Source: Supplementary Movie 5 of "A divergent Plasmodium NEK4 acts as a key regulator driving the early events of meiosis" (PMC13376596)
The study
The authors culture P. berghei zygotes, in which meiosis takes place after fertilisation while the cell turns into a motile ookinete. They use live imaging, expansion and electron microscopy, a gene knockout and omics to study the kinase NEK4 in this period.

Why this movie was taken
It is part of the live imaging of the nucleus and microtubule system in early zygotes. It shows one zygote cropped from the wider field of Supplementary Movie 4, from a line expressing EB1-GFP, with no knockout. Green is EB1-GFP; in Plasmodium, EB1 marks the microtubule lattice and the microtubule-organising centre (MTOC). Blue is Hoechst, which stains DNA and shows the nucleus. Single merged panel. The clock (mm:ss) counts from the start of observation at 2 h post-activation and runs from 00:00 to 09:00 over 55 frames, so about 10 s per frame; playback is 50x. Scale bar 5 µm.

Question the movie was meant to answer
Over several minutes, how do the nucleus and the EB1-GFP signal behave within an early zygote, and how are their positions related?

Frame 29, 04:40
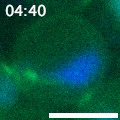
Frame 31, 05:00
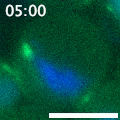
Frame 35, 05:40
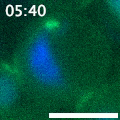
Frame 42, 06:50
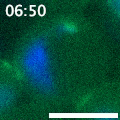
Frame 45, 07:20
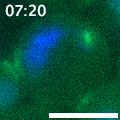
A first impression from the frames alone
The MTOC picks up and carries a separate small DNA-containing body. Seen: a dim Hoechst patch starts several µm from the MTOC. The MTOC meets it at about 04:30, and it then stays within about 1 µm through turns and pauses until about 07:40, even at 05:40 to 06:50 when the main nucleus lags. It lies inside, ahead of or behind the bar at different times, so it is not simply the nuclear neck. Established: apicoplast and mitochondrion contain DNA and can associate with the outer MTOC in other Plasmodium stages. Inference: an organelle docks at the MTOC in the zygote. Alternatives are unincorporated DNA, such as a leftover male genome or micronucleus, or chance overlap in depth.

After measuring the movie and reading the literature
Moving spindle-pole spot meets small DNA-stained body
In one just-fertilised malaria parasite, a small, faint DNA-stained body that starts about 4 µm from the nucleus is met by the moving microtubule-organising spot and then appears to stay close to it for about three minutes; what the body is has not been tested.

What cannot be tested here comes first: no organelle marker, nuclear-envelope label or z-stack exists, so identity, depth and attachment are open. The pick-up was seen in 1 of 15 zygotes.

The first reader saw a dim Hoechst patch meet the EB1-GFP focus and then travel with it. The sighting holds and begins earlier than stated. Green leaks into blue in this display, so I measured the leak on GFP-only cells (about 0.44) and subtracted it. A compact, elongated Hoechst body remains from frame 1, just inside the cell's lower rim. It drifts along the rim while nucleus and MTOC are on the other side. Through frames 1-27 it stands 4-11 noise SD above cytoplasm, 2.9-4.3 µm from the nucleus, with essentially no bridge to it.

Between 04:20 and 04:40 the MTOC sweeps round the cortex and meets it. From frame 29 to 47 the tracked signal stays 0.37-1.04 µm from EB1, as that focus climbs the left side and crosses the top. Steps correlate at 0.52, against -0.11 before, and no circular time shift gave as long a run of closeness.

Evidence against a simple reading: after contact a dim nuclear neck also reaches EB1, the tracker sometimes jumped onto it, and the body-to-nucleus bottleneck rose to 0.1-0.98. Part of the closeness is therefore built in. Brightness also rose from 0.8% to 2.4% of the nucleus. That the early patch and later hook are one object rests on the frame-by-frame images at the meeting.

The paper's Fig. 2b traces this cell, draws the hook as nucleus and leaves out the early patch. The early frames show a separate object that this tracing does not include.

Identity is inference. About 1% of nuclear Hoechst is too little for an unfused male nucleus but fits multi-copy organelle DNA. The apicoplast is my favoured guess, because apicoplast and mitochondrion associate with the outer centriolar plaque in blood stages (PMC10727503). A nuclear tail, appendix or fragment is the main rival (PMC12822446).

Repetition is weak. In Movie 4, 0 of 14 other zygotes show a pick-up; 1 of 14 has a Hoechst body beside EB1 that later parts from it and may lie outside the cell. Compression makes the 13 negatives weak. Movies 1 and 3 show none; Movies 2 and 9 were not testable.

My searches found no report of a moving zygote MTOC meeting such a body. Organelle-MTOC association itself is known, so this is at most a new case of a known kind. Decisive test: EB1 with apicoplast, mitochondrial and nuclear-envelope markers in 3D.

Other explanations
1) Nuclear tail or appendix (the authors' tracing draws it so): about 0.2. For: dim bridge to the neck after contact; tails and appendices known from ookinete volume EM. Against: 3-4 µm away with no measurable bridge in frames 1-27; a DNA-poor thread could still link it, or the post-contact hook could be nuclear and the earlier patch a different object. 2) Nuclear fragment, micronucleus or remnant male DNA: about 0.15. Against a whole unfused male nucleus: about 1% of nuclear signal is far too little. 3) Mitochondrial nucleoid: about 0.1; same logic as the apicoplast. 4) Different depth, or a body outside or in a neighbouring cell: about 0.1. Against: it stays within the rim and follows EB1 across the cell. 5) GFP bleed, noise or compression: below 0.02; the unmixed body is offset from EB1 and persists. Active carriage against shared confinement at the cortex is open; the time-shift test favours association but is partly biased by the neck.

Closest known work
Nearest opened: PMC10727503 (passages): in P. falciparum schizonts by expansion microscopy, apicoplast and mitochondrion keep an association with the outer centriolar plaque during fission. Same: possible organelle-MTOC contact. Left as new, if the identity holds: a meeting seen live in a zygote with a moving MTOC. PMC12822446 (opened, passages): volume EM of zygote-to-ookinete stages finds nuclear tails with a microtubule, nuclear appendices, nuclear splitting during relocation, and apicoplasts; fixed; best support for the nuclear rival. PMC2846956 (opened, passages): apicoplast DNA by qPCR in P. berghei; no imaging. PMC12083691, PMC11708027 (search openings only): apicoplast fission and inheritance in blood stages. PMC13376596: source, opened.

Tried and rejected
GFP bleed into blue: measured and subtracted; result unchanged for coefficients 0.36-0.48. Continuity with the nucleus before contact: none found, while the same test reports connection after contact. Chance proximity: circular shifts, partly biased by the neck. Second Movie 4 cell: distances 0.7-1.0 µm up to frame 15, then 0.3-2.6 µm, with the tracker jumping between objects, so no measured replication is claimed. Movie 9 unmixing failed because of its display range. Whole unfused male nucleus: too dim.

